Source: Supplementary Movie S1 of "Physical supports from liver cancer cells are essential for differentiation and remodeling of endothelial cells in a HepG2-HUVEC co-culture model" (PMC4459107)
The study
The authors culture human endothelial cells (HUVEC-C3) in the same dish as human liver cancer cells (HepG2-DsRed) and ask how the two cell types affect each other, as a model of blood vessel formation in tumors.

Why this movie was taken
It follows the basic, untreated co-culture live, after both cell types were seeded together at maximum confluence on a petri dish. The movie legend gives a 2:1 ratio of HUVEC-C3 to HepG2-DsRed; the main text mostly uses the reverse, so the ratio is unsure. HUVEC-C3 carry a FRET sensor for caspase-3: live cells look green, and cells with active caspase-3 (apoptosis) look blue. HepG2-DsRed express a red fluorescent protein. The large panel shows the green/blue FRET image; the inset at bottom left shows red and green together. Red arrows were added by the authors. The printed clock runs from 0 to about 20 h 37 min, over 104 frames (about 12 min apart if evenly spaced). Scale bar 100 µm in the large panel.

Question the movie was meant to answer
Do the shape, arrangement and survival of the endothelial cells change over time in this co-culture, and if so, when and how?

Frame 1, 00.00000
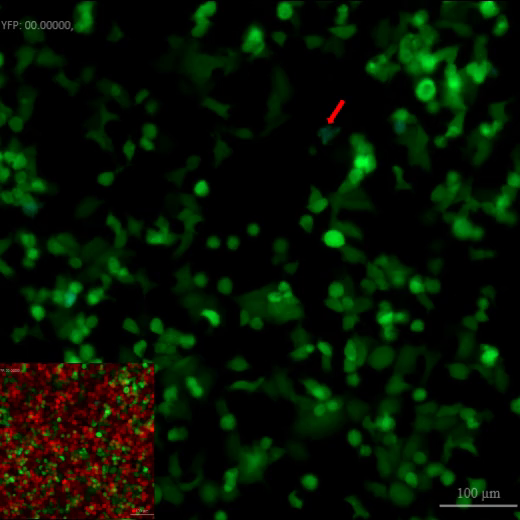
This dish holds two cell types that shape each other in a liver tumour: endothelial cells (HUVEC-C3), which line blood vessels, and HepG2-DsRed hepatoma cells. In other work, tumour cells secrete factors such as VEGF that promote endothelial survival and migration, and endothelial cells can elongate and join into cords, an early step of vessel formation. The endothelial cells also report their own death: active caspase-3 cuts the linker in their FRET sensor, energy transfer is lost and emission shifts from acceptor to donor. The movie asks whether contact with tumour cells, without any drug, changes endothelial shape, arrangement and survival.

At the start the endothelial cells are dispersed and not organised into a network. Many are still compact and round, probably because they have only recently attached, while others have flattened into polygons or short spindles, and some sit in loose clumps. The apparently empty spaces between them are largely occupied by HepG2 cells, which the inset shows packed throughout the field. Nearly all endothelial cells keep an intact sensor, so they are alive; only a few, including the arrowed one, show caspase-3 activity. That low level of death could come from detachment and seeding stress rather than from the tumour cells.

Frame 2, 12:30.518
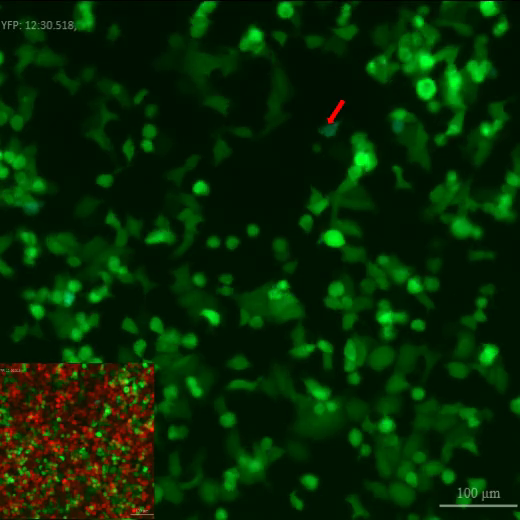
Over these twelve and a half minutes the endothelial cells mostly hold their positions and show no net move toward cords, as expected when spreading and migration take hours. Locally they are active: several shift their edges slightly, probably through actin-driven protrusion and retraction while still anchored to the dish or to neighbouring cells.

The clearest event is a probable division. A single round cell just to the left of the large, flat central cell is now two smaller halves side by side, a change fast enough for anaphase and cytokinesis. Apoptotic fragmentation is less likely, because both halves keep an intact caspase-3 sensor. So at least one round cell was probably mitotic, not simply newly attached as I suggested earlier.

The same few cells still report caspase-3 activity, including the arrowed one, which has become somewhat more compact. I see no clear new deaths, so there is no rapid wave of apoptosis. The HepG2 layer is essentially unchanged.

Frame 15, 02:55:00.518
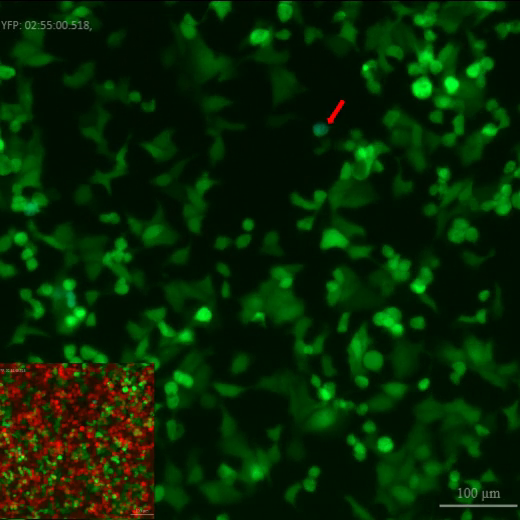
The endothelial cells are now remodelling their shape individually, not yet assembling into cords. Below the large central cell, one compact round cell elongates and flattens into a tapered spindle over roughly two and a half hours, a pace that fits integrin adhesion and actin-driven spreading. Other cells stay round or sit in tight clumps, possibly because the crowded HepG2 cells limit their access to the dish; that is a guess.

The two halves from the earlier probable division have drifted apart and still carry intact sensor, which strengthens that reading. Late in this interval, a broad, flat cell toward the lower right draws into a smooth disc, probably mitotic rounding, though division has not followed yet.

The arrowed cell loses its irregular outline and becomes a compact ball while its caspase-3 signal persists, consistent with apoptotic contraction and loss of adhesion. One weaker caspase-3-positive cell in the upper right is no longer evident, perhaps detached. Death remains sparse, so most endothelial cells are surviving alongside the tumour cells so far.

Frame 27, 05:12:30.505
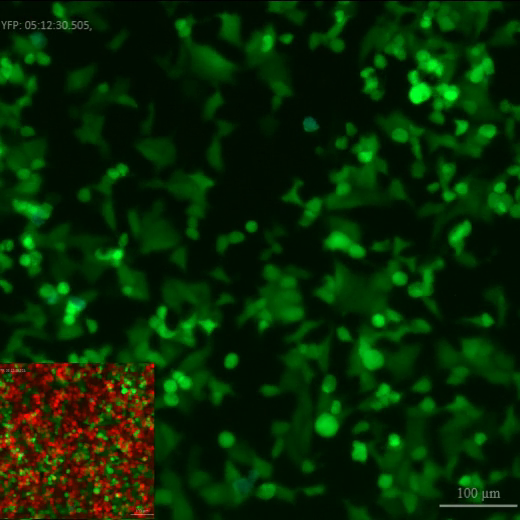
The endothelial population is still turning over cell by cell rather than building vessels: several cells divide, others round up and a few start to die, but no continuous cords link them. Left of the large central cell, a bright round cell splits in two between 3:20 and 3:32. Both halves keep an intact sensor and then flatten into angular shapes within about an hour and a half, as daughters do when they rebuild adhesions after cytokinesis. At the upper left another cell rounds and becomes two by 5:00. Just below the disc I noted earlier, a cell splits in two between 4:22 and 4:35, its round neighbour becomes lobed in the next twelve minutes, and the group spreads into a short chain, so these are probably divisions too.

Lower down, a large spread cell pulls into a ball in under half an hour and stays round for well over an hour. The disc I called probable mitotic rounding has stayed undivided for over two hours, so that reading is weaker; delayed mitosis or loss of adhesion could explain both.

Caspase-3 activity newly appears in a cell near the bottom around 4:35, and by 5:12 in one at the upper left, while the formerly arrowed cell stays positive. Death is therefore continuing beyond the initial few cells, but most endothelial cells remain alive.

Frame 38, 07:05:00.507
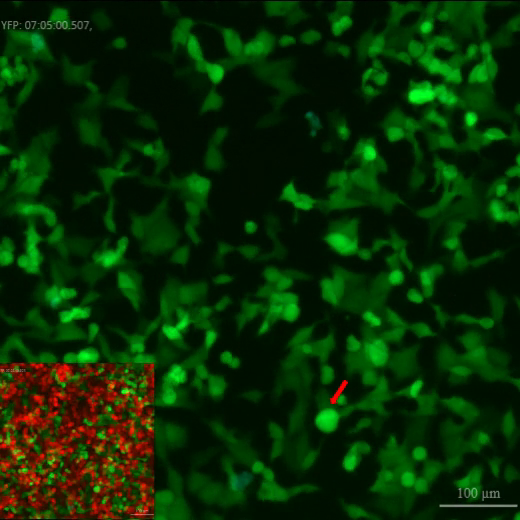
The endothelial cells are starting to connect locally, while division and death continue around them. More of them stretch into spindles and touch end to end, and in the upper right a compact clump opens into a small ring around a gap. This could be early cord-like arrangement, but it could also be cells spreading around HepG2 neighbours; no network spans the field.

Left of the lower centre, a round cell splits into a pair by 5:50, and both halves keep an intact sensor, so this is probably another division. Near the top, a broad flat cell contracts into a dense oval by 5:37, holds it until 6:15, and within the next twelve minutes becomes two bodies with intact sensor that then spread apart. Rounding for well under an hour followed by an abrupt split fits mitosis and cytokinesis, so this is probably a division as well.

The newly arrowed disc has stayed round, undivided and caspase-3-negative for about three and a half hours, too long for normal mitosis; mitotic arrest or weak adhesion could explain it. The cell arrowed at the start now breaks into small caspase-3-positive pieces, supporting completed apoptosis. Most cells survive.

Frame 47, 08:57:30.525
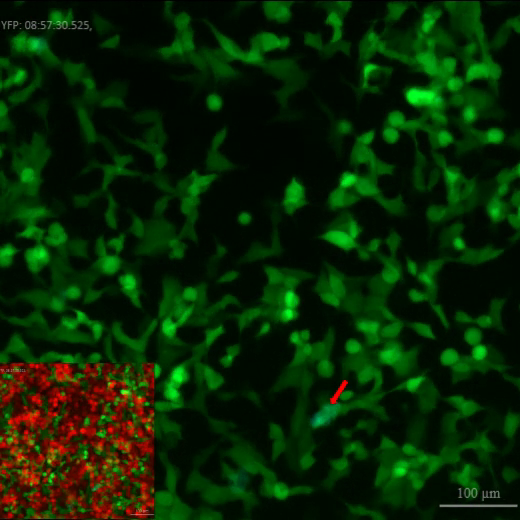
The long-rounded endothelial cell now commits to apoptosis. Its sensor is intact at 7:17, but by 7:30 the whole cell reports caspase-3 activity, a switch within about twelve minutes after more than three and a half hours as a disc. In other cells, once mitochondria release cytochrome c, caspase activation is similarly abrupt. By 8:07 the smooth outline has collapsed into a lumpy, elongated body, fitting caspase-driven blebbing. Death after mitotic arrest or failed adhesion both remain possible; a tumour-cell signal is not shown.

Proliferation probably continues nearby: a round cell above the dying one becomes two small halves between 8:45 and 8:57, both with intact sensor. Several other cells farther right round up, but their fate is still open.

The fragments of the first arrowed cell fade from view, probably by detachment, dispersal or uptake. The upper-right ring persists and many cells look more slender, yet their contacts remain local. Most endothelial cells survive without forming a field-wide network.

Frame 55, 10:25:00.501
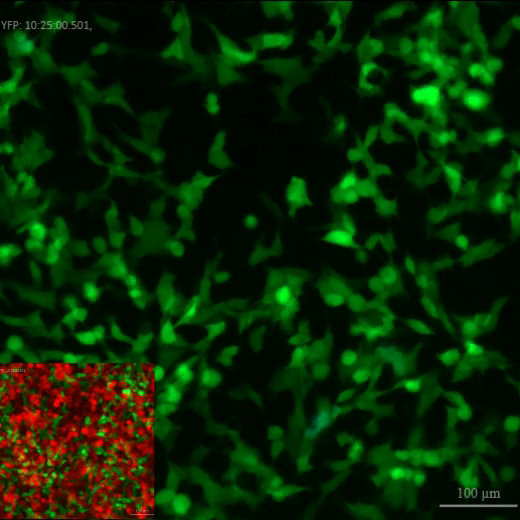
Cell division and apoptosis continue side by side, and some cells that had rounded up were dividing rather than failing to adhere. The isolated round cell near the top becomes two small halves by 9:10, both with intact sensor, so it probably divided, yet they remain compact more than an hour later. In contrast, paired discs in the upper right spread into curved or angular shapes, as cells rebuilding adhesions would. Farther right, a disc that had rounded by about 8:45 separates into two joined lobes at 9:47 with intact sensor, and a bright round neighbour becomes lobed and blebbed at 9:22, then spreads into an angular shape. The first is probably a division; the second may be one, with daughters overlapping. Surface blebbing is common around cytokinesis, and neither cell activates caspase-3.

A second death begins above and to the right of the arrowed cell: caspase-3 activity appears by about 9:10, strengthens, then the compact signal gives way to a diffuse, irregular body by 10:25, probably through blebbing or fragmentation. The arrowed cell stays caspase-3-positive and becomes more ragged, supporting irreversible apoptosis. Being neighbours could reflect a shared local stress or chance.

Short chains and the upper-right ring persist, but no field-wide network forms, and most cells survive.

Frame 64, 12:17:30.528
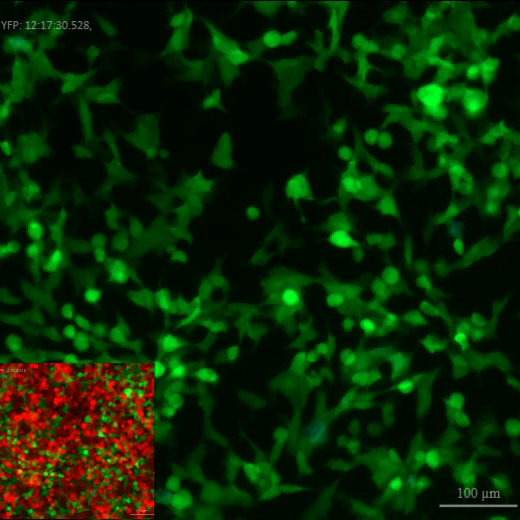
The endothelial cells keep rearranging locally, but their contacts prove reversible, while a further cell enters apoptosis. The upper-right ring no longer closes around its gap, as its cells pull into separate round and branched shapes. Another small loop appears left of the large central cell, so these rings look more like changing contacts around neighbours, perhaps HepG2 cells, than a stable vessel precursor. Below the former ring, a spindle-shaped and a curved cell round up and come to lie side by side by about 12:00. They were separate beforehand, so this pair arose by retraction and contact and not by division.

Farther right, a flat cell with intact sensor at 10:50 reports caspase-3 activity by 11:02, again an abrupt switch, and persists as a small, faint body to 12:17. The earlier arrowed cell becomes dimmer and more diffuse, probably as it breaks down or lifts off. A weak signal near the bottom, from about 11:27, may be another death.

Near the top, the two halves that had stayed compact flatten into angular shapes and send out a thin process, supporting a completed division. Most endothelial cells survive, without a field-wide network.

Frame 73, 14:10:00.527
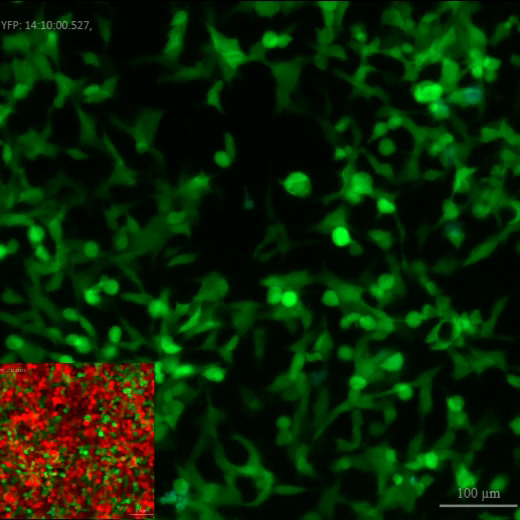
Apoptosis is now reaching more endothelial cells, while survivors keep building small loops. In the upper right, a bright round cell switches from intact sensor to caspase-3 activity between 12:30 and 12:55, and a cell touching its bright neighbour follows within about an hour. The isolated round cell near the centre holds intact sensor at 13:45 and is a shrunken, irregular caspase-3-positive remnant by 13:57, so activation and collapse took about twelve minutes or less. Near the bottom, the weakly positive cell I noted breaks into ragged pieces, and the large round cell touching it, still intact at 13:07, switches by 13:20 and then becomes lobed, so two neighbours die there in turn. Long-rounded cells recur among the dying, which fits failed adhesion or mitotic arrest, but tumour-derived stress remains possible.

Elsewhere, slender cells curve around new gaps at the lower centre and right, probably bending around HepG2 cells. The large cell above centre and a bright, tailed neighbour below it retract their tails and round up, both still caspase-3-negative. Near the upper centre, two overlapping cells separate into a round and a slender body. Most cells survive, and the loops remain separate rather than joining into a network.

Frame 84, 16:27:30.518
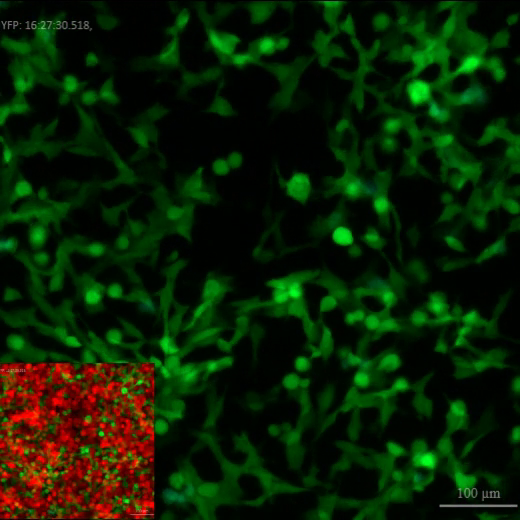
Apoptosis is spreading to more places, and it now takes spread cells as well as rounded ones. Right of the large rounded cell, a round cell with largely intact sensor at 14:35 reports strong caspase-3 activity by 14:47, then shrinks to a faint streak by 16:27. A tapered cell just below switches in the same twelve minutes. A long spindle at the right edge also starts to report then, but its signal rises only partway over about an hour and it stays spread, so its death is slower or incomplete so far. By 16:02 a compact cell on the rim of a loop right of centre switches and dims. Further caspase-3 signals appear at the left edge and around the lower half. Prolonged rounding therefore cannot explain all the deaths; crowding, nutrient loss or tumour-derived stress are possible, but none is tested here.

Survivors become more slender and branched. At the lower centre, they bridge into a small mesh around gaps, while the ring at the right collapses, so loops still form and dissolve. The large rounded cell stays caspase-3-negative and grows short points, perhaps trying to re-anchor. Near the upper centre, the slender member of the separated pair rounds up beside its round partner, so the two round cells there are neighbours and not fresh daughters. Most endothelial cells remain alive.

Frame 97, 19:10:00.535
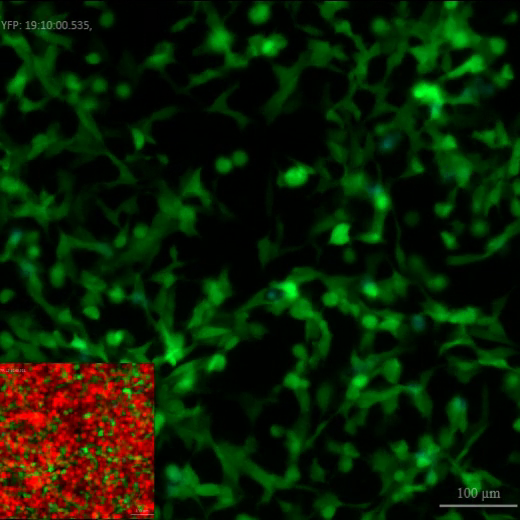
The endothelial population is splitting into two fates: some long-rounded cells re-anchor, while caspase-3 activation spreads to more sites. The bright round cell in the upper right and another right of centre become angular by about 18:20 with intact sensor, so rounding was reversible. The large rounded cell near the centre contracts and keeps its short points, but does not spread. The two round neighbours near the upper centre also stay round, with intact sensor.

In contrast, the bright cell near the lower right switches to caspase-3 activity between 17:42 and 17:55 and becomes ragged. New caspase-3-positive bodies appear beside the central clump, below the upper-right cluster and near the left edge, so death is scattered and probably not passed on from one focus.

Survivors still remodel: the lower-centre mesh loses its small gap as cells draw into a thicker strand, and a curved chain persists at the centre. Contractile pulling between joined cells could do this. The chains lengthen locally, but most cells survive without a field-wide network.

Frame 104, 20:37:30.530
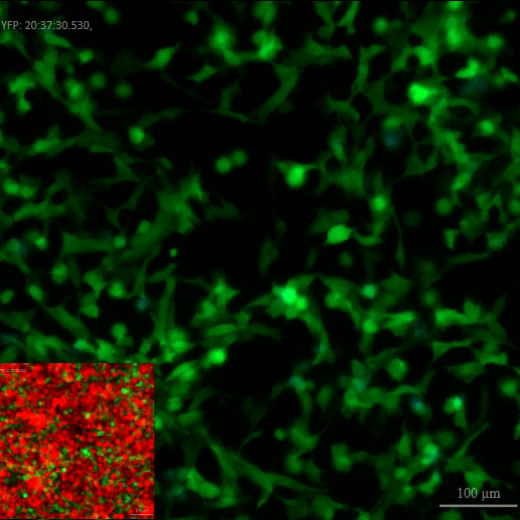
Caspase-3 activity now reaches cells within the endothelial chains, so death can weaken the same structures that survivors build. In the curved chain at the centre, a round cell in its descending arm collapses into a thin positive streak and the round cell at its lower end becomes positive in the same interval, between 19:35 and 19:47. Just right of the chain, a body that was only partly caspase-3-positive becomes a compact, uniformly positive ball by 20:00; a dying cell overlapping a live one at first is also possible. An older positive body nearby frays and fades, probably by fragmenting, while part of a slender cell below it becomes positive and rounds into a ball by 20:37.

Re-anchoring continues: the bright angular cell right of centre stretches into a tapered lens, and the large rounded cell above it draws out tails. The round pair stays unchanged.

Over 20 hours, many endothelial cells became slender and joined in short, changeable chains, while caspase-3-positive bodies rose from about 4 to about 14 in the field, mainly after about 13 hours. Most endothelial cells survive, without a field-wide network. The HepG2 DsRed signal roughly doubled over the same time, fitting tumour-cell growth, protein build-up or both. Without endothelial cells cultured alone, this movie cannot assign the endothelial changes to the HepG2 cells.

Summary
Endothelial cells and HepG2 tumour cells share one crowded culture, where each endothelial cell's fate depends on its adhesion, its contacts and its survival state. At the start the endothelial cells are dispersed, many of them compact or round, and nearly all have an intact caspase-3 sensor. Over the first six hours they spread, probably through integrin adhesion and actin-driven protrusion: their footprint grows from about 26% to 33% of the area and then stays level. Round cells repeatedly split into pairs with intact sensor, so division probably continues through at least the first ten hours. From about 7 hours many are slender or branched, compact round objects fall from about a quarter to an eighth of those outlined, and cells touch in short chains and small rings. Rings open and new ones form, as at the lower centre by 14:10, so contacts are made and broken. Single cells switch on caspase-3 abruptly, often within one twelve-minute step (7:17 to 7:30 in the second arrowed cell). About 4 caspase-3-positive bodies are present at a time during the first 12 hours, about 6 from 12:40 to 15:10, 9 from then to 17:55, and 14 in the last two and a half hours. Most endothelial cells remain alive.

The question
The movie answers partly. Shape and arrangement clearly change: dispersed, compact cells (0:00) give way to flatter cells (5:12), slender cells in short chains (from about 7:00, clear by 10:25), local loops (14:10) and longer strands around gaps (20:37). These strands partly connect but show no lumen and no stable field-wide network. Survival also changes: the number of caspase-3-positive bodies is low and steady for about 13 hours, then rises more than threefold. The count misses detached cells and cannot separate fragments of one cell from neighbours, so the death rate stays unknown. The paper's other movies are image stacks of the same kind of co-culture, not endothelial cells cultured alone, so nothing here shows that HepG2 cells cause either change.

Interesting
First, rounding has more than one outcome. Some cells round for under about an hour and then split, as in mitosis (near the top at 6:27); some stay round for hours and then die (the cell arrowed from 6:15, dead from 7:30); and others re-anchor (two bright cells by 18:20). I am confident of these outcomes, but not of the cause of the long rounding, which could be mitotic arrest or failed adhesion. A histone reporter with an adhesion marker would separate them.

Second, loops and strands curve around spaces that lack endothelial signal. HepG2 DsRed is about 30% brighter in these gaps than over endothelial cells from the start, and the largest gap does not widen, so the strands form around spaces that tumour cells already occupy. HepG2 clusters may therefore shape the pattern, rather than endothelial cells building vessels by themselves. In other work, HepG2 cells stimulate endothelial migration and tube formation (PMC5627255), so secreted signals are also possible. I am fairly sure of the pattern and unsure of the cause. Full-resolution DsRed tracking, and inert beads or non-tumour cells in place of HepG2, would test it.

Third, late deaths are scattered, take spread as well as rounded cells, and include cells within strands (19:47). They could prune connections, or simply reflect crowding and nutrient loss as the HepG2 DsRed signal roughly doubles. Confidence is low. Mapping deaths against strand breaks, with caspase inhibition, medium renewal and endothelial-only controls, would tell.

